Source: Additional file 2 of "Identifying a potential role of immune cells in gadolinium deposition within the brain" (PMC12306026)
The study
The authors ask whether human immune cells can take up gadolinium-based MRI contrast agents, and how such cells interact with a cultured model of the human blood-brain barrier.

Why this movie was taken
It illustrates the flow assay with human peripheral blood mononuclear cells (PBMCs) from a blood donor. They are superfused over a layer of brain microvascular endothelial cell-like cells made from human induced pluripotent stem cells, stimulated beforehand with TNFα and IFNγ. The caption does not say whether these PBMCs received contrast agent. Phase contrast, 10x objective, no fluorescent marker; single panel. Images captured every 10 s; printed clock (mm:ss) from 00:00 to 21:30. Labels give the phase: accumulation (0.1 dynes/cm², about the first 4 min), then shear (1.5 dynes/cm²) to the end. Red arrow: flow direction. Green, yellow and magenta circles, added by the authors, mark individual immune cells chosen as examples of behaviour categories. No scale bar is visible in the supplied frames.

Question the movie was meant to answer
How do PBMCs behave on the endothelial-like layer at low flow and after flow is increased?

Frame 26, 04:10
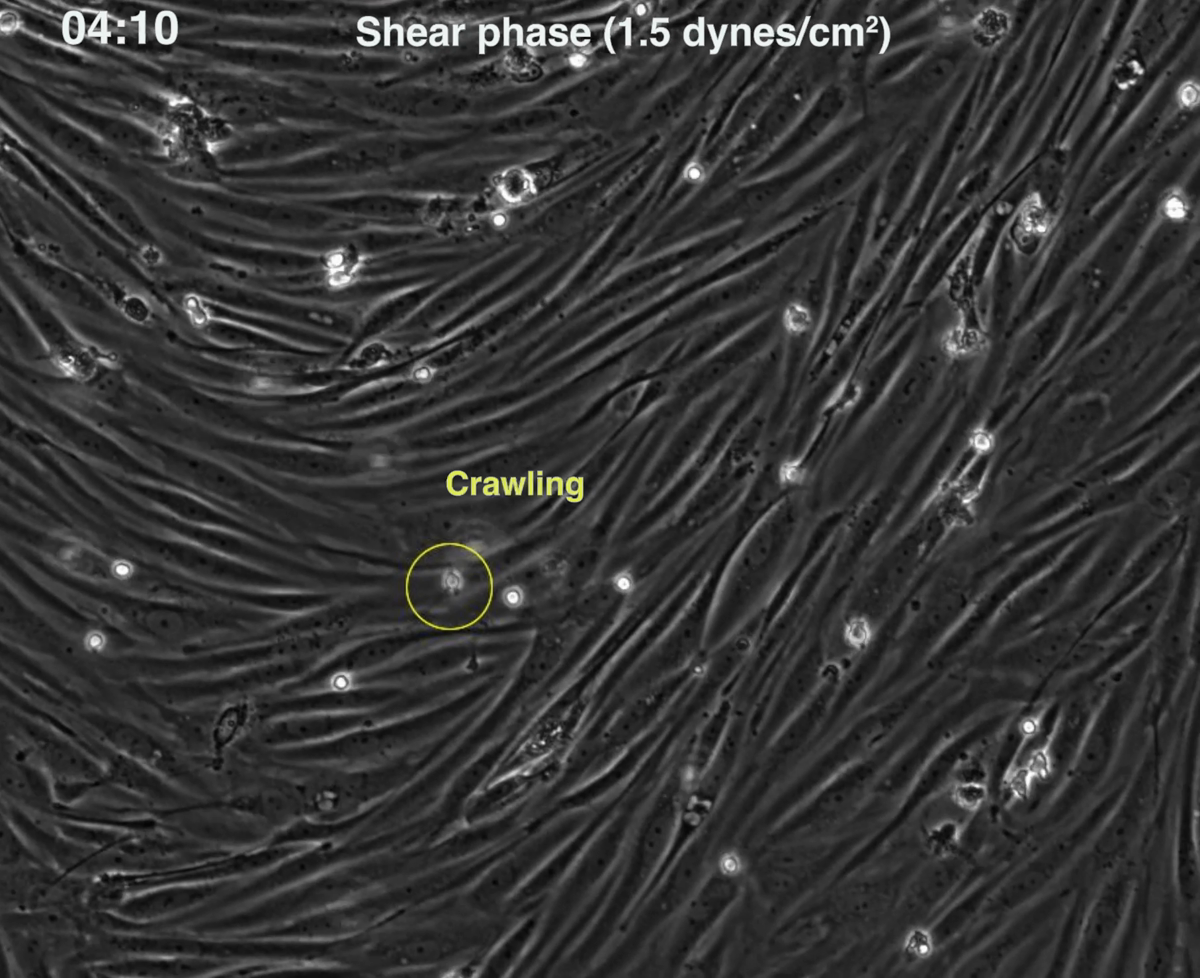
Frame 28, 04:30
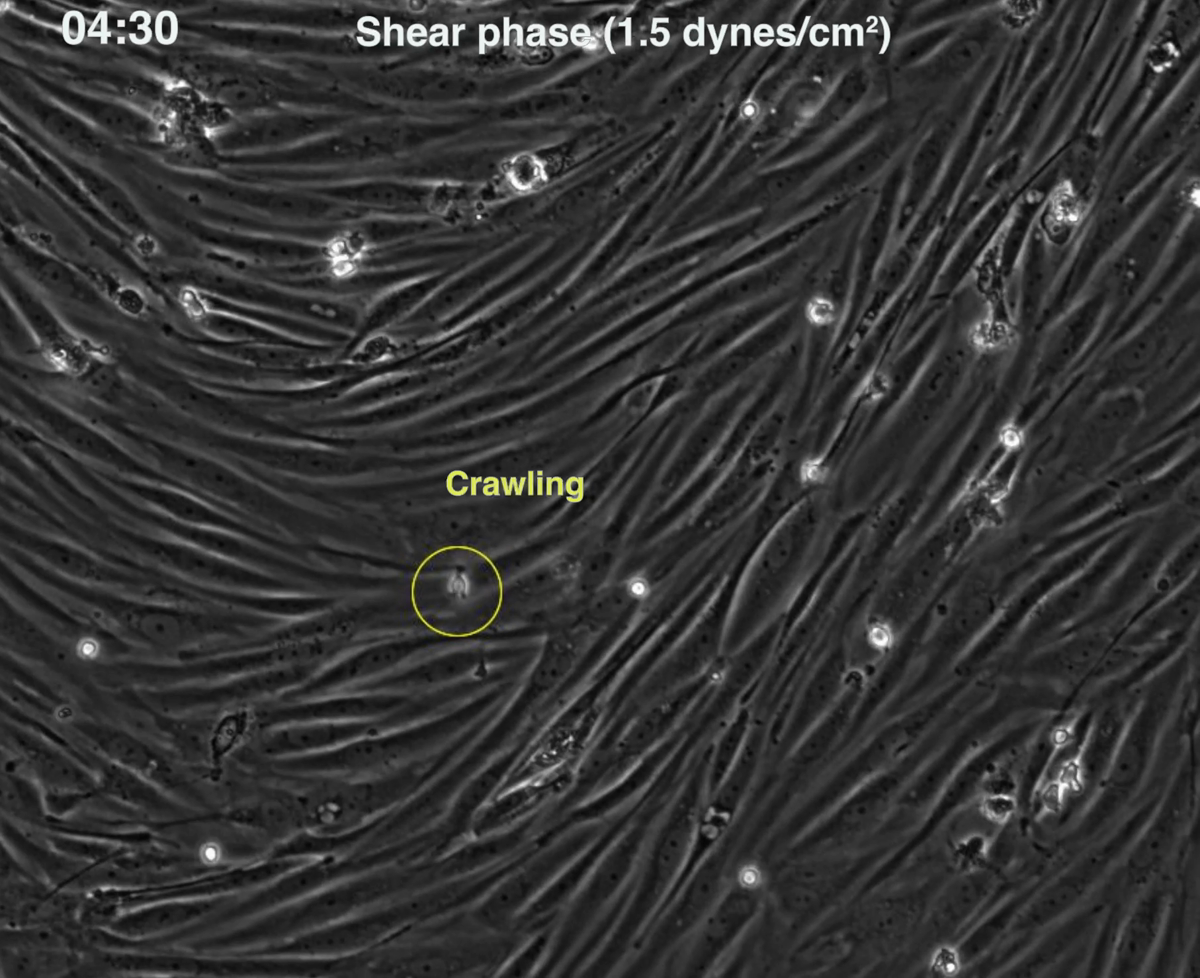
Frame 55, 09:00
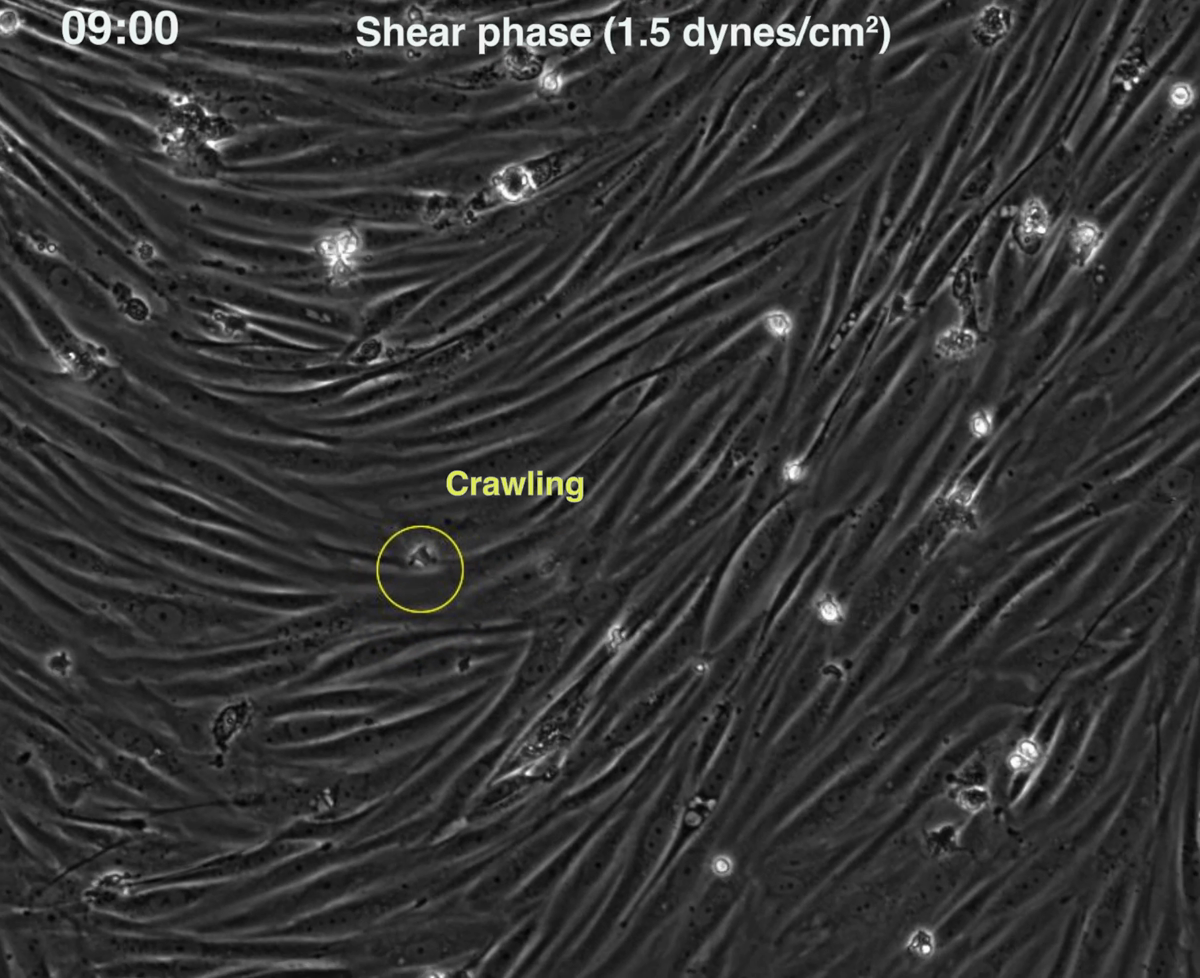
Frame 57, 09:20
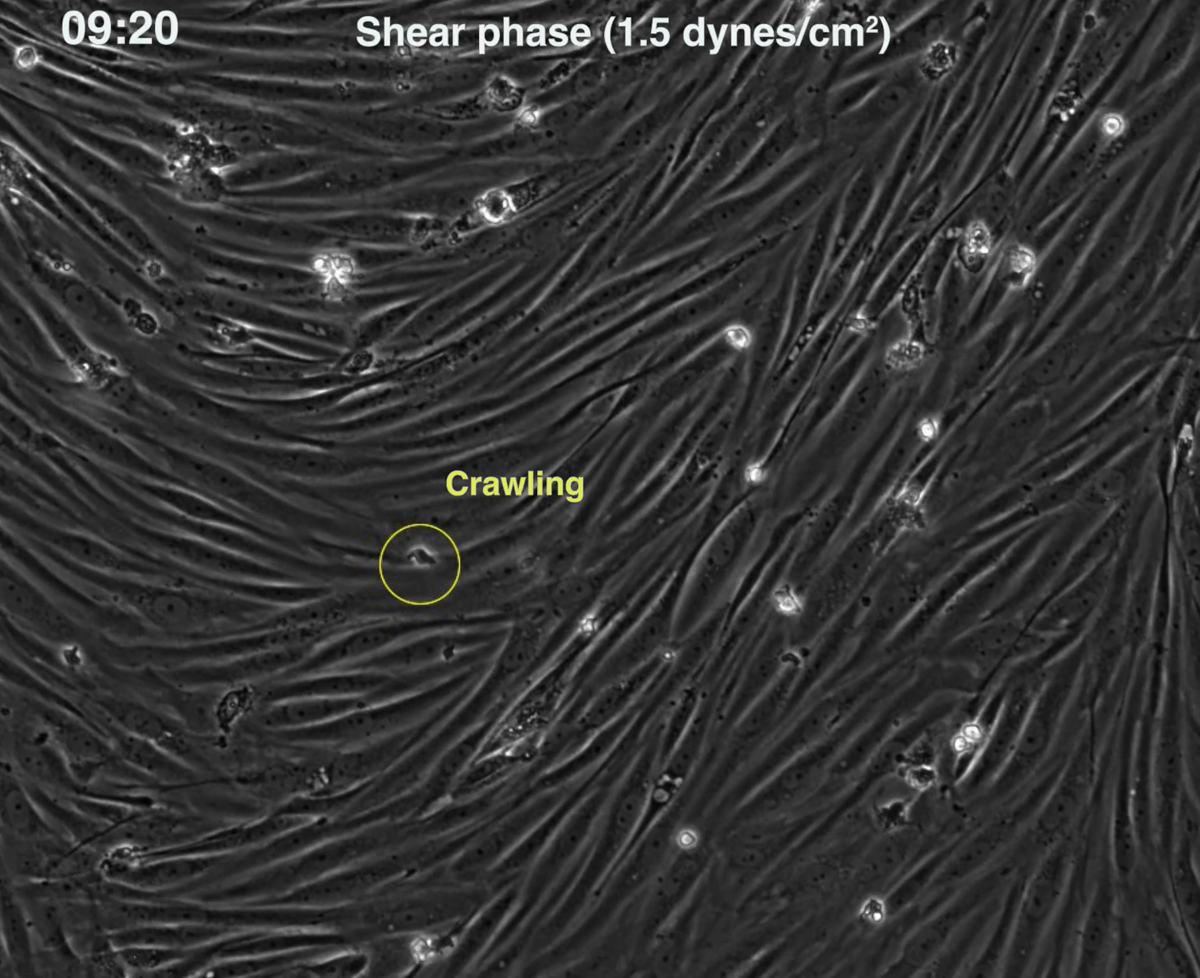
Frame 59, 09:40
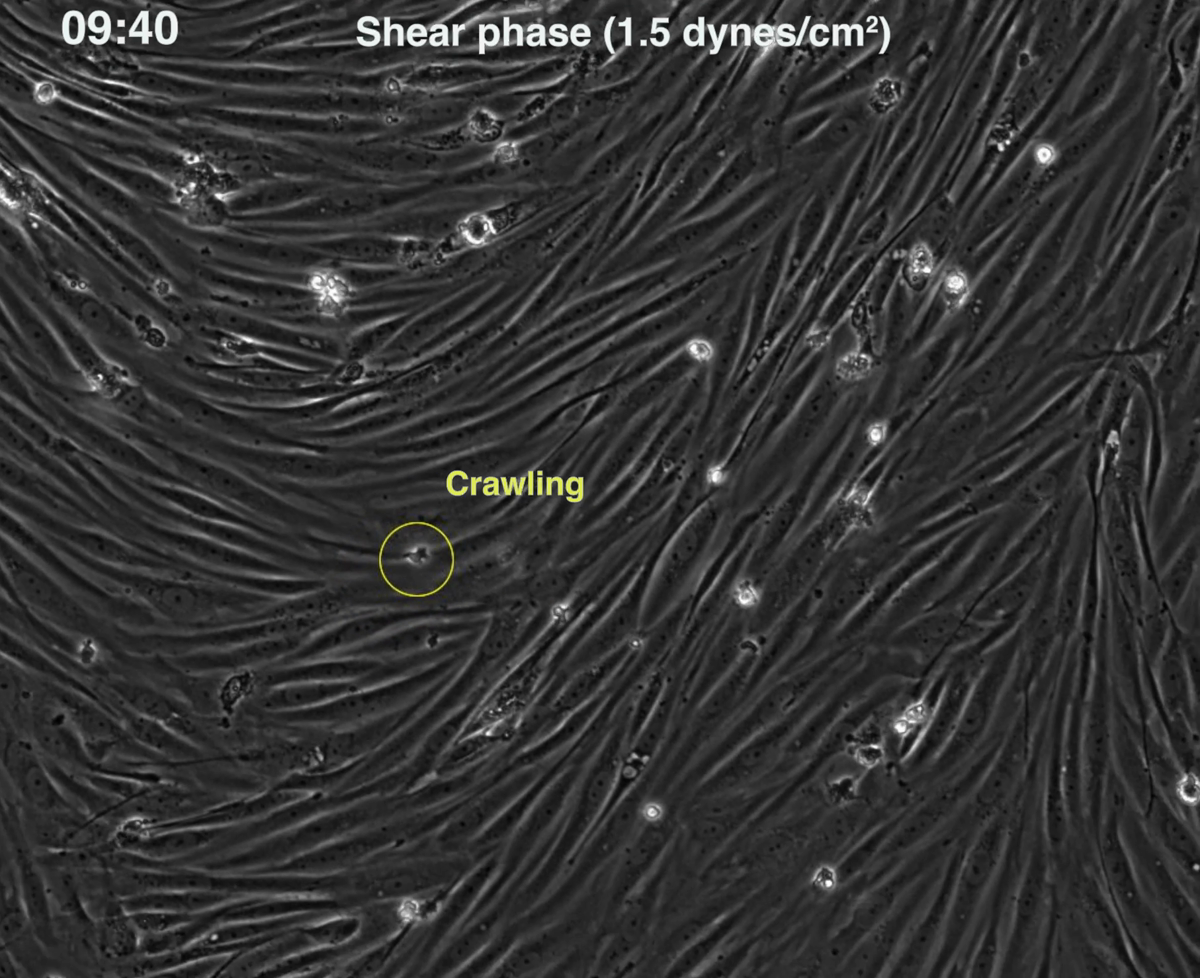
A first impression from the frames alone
The behavioural switch falls near 05:00–05:10, not at the printed 04:00 shear label, and crawling by the circled cell begins at the same time. Seen: loose PBMCs are still sharp near the wall after the label changes to shear. They stop appearing between 05:00 and 05:10, when one round cell held since 03:10 also vanishes and the circled cell, stationary until then, starts to travel. From the notes, the same recording is published elsewhere with shear labelled from 05:00. Inference: the real flow step was probably about a minute later than printed, and higher shear may have set off crawling in an already spread cell. Counter-evidence: the strand cell starts to shift by about 04:10–04:30, so shear cannot be needed for all motility. If 05:00 is right, adhesion and detachment figures counted from 04:00 would include a minute of low flow.

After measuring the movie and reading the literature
Flow increase comes a minute after its label
In this film of blood immune cells on a blood-vessel-like layer, the flow very probably rises just after 05:00 rather than at the printed 04:00, as the authors' Methods and a second copy of the same film already say, and the one highlighted cell starts to crawl about 10 to 40 seconds later.

Immune cells settle at low flow, and a sudden rise then washes off those not held firmly. Such a rise should clear loose cells, smear passing ones into streaks and push attached ones downstream. We used these signs to date it. No pump log is available, so the step time is inferred.

The movie prints the shear label from 04:00. Loose cells remain sharp after that: 1 to 11 per frame at 04:00-05:00, then 1 at 05:10 and none at 05:20. Their number had been falling since 03:00, so a dwindling supply may explain much of this. A second sign is stronger: background change at 05:10 is 1.46, against 0.86-1.07 in the other 15 steps measured, and several attached cells shift downstream. Some tests were less kind. A patch-shift measure was only marginally highest at 05:10, digital zoom hides any similar jolt at 04:00, and no genuine streak was found in the main movie's 34 tested frames.

The one independent recording supplies the streaks. They occur in 1 of 29 tested frames, at 05:10, whereas its loose cells at 04:00-05:00 are round. Its attached cells showed no downstream jump. The authors' own material then agrees: Additional file 3 is this same recording with shear labelled from 05:00, and Methods give 5 min of low shear and 20 min of high shear, which fits a clock ending at 25:00. Captions say four minutes. Fig. 5 has no time course, and the Fig. S6 image could not be opened. A similar assay steps at 5 min, but others use 4 min. The 04:00 label is very likely an error in this file.

One cell was tracked for crawling. It landed by 03:40, had flattened by 04:10 under low flow and changed shape in place. Net movement began at 05:20 and was steady from 05:50, 10-40 s after the step. Whether shear caused this is untested; a normal delay after landing fits as well. Crawling within seconds of raised shear was already described in mouse T cells in 2013.

Whether published counts were affected is unknown: scoring is defined from shear onset, not from the movie's label. Separately, files 2 and 3, and files 4 and 5, each show one recording under captions naming different cell types, possibly through mixed file versions.

The timing observation is real, but it is a labelling matter that the paper's own materials largely resolve.

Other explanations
1. Step at 04:00, with loose cells taking a minute to clear. For: the caption says four minutes; a jolt at 04:00 cannot be excluded under the digital zoom. Against: sharp, unstreaked loose cells persist to 05:00 in both recordings, and streaks in the second come only at 05:10. About 4%.
2. Loose cells disappear only because the supply runs out. For: the gradual fall from 03:00. Against: background change at 05:10, streaks in the second recording, and the 05:00 labels. About 3% as sole cause; as a contributor likely.
3. Stage bump or focus jump at 05:10. Against: whole-field shift only 0.1-0.16 px, and the same clock time in a second recording with streaks. About 3% for the main jolt.
4. Crawling onset reflects time since landing (landed by 03:40) and not shear. Not excluded: one cell, one step time. About 50%.
5. Onset created by the authors' moving circle. Unlikely: the centroid came from image texture and begins to travel at 05:20, while the circle itself moves sideways only from 05:50. The circle did define the measuring window.

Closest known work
Nearest on timing: PMC11999694 (opened; UFMTrack, same type of assay, includes an EECM-BMEC dataset): 0.1 dynes/cm2 for 5 min (frame 30), then 1.5, with rapid detachment and analysis from 5.5 min. Differs: mouse cells in the main dataset.
Nearest on behaviour: PMC3560242 (opened): after shear is raised, unbound T cells are washed away and resistant ones 'polarize within seconds and start crawling'. Differs: mouse cells, step at 4 min; here the cell had already flattened before the step.
PMC10204262 (opened): 4 min accumulation, then 1.5 dyn/cm2 on EECM-BMEC-like cells, including PBMCs. Same model; it shows that a 4 min protocol is also in use.
PMC13741953 (opening of abstract only): LFA-1 sensing of flow in upstream migration; background.
Left as new: only the dating of the step inside this file, which the paper's own materials already imply.

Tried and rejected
ORB registration on all frames returned nothing and a slow tracking script returned nothing. A first transient count suggested a burst at 04:00-04:20; it was a registration error, removed by a refined zoom model. Small-blob displacement mixed in endothelial texture: 05:10 did not stand out, with larger values at 04:00-04:30 and 05:50-06:50. Patch-shift test: only marginally highest at 05:10. Streak detector: hits in the main movie and one at 04:10 in the second recording were rejected on inspection, while the same detector found the visible streak at 05:10. In the second recording the leftward share of bright spots showed no jump at 05:10 (0.10, against 0.07-0.12 before and 0.13 after).

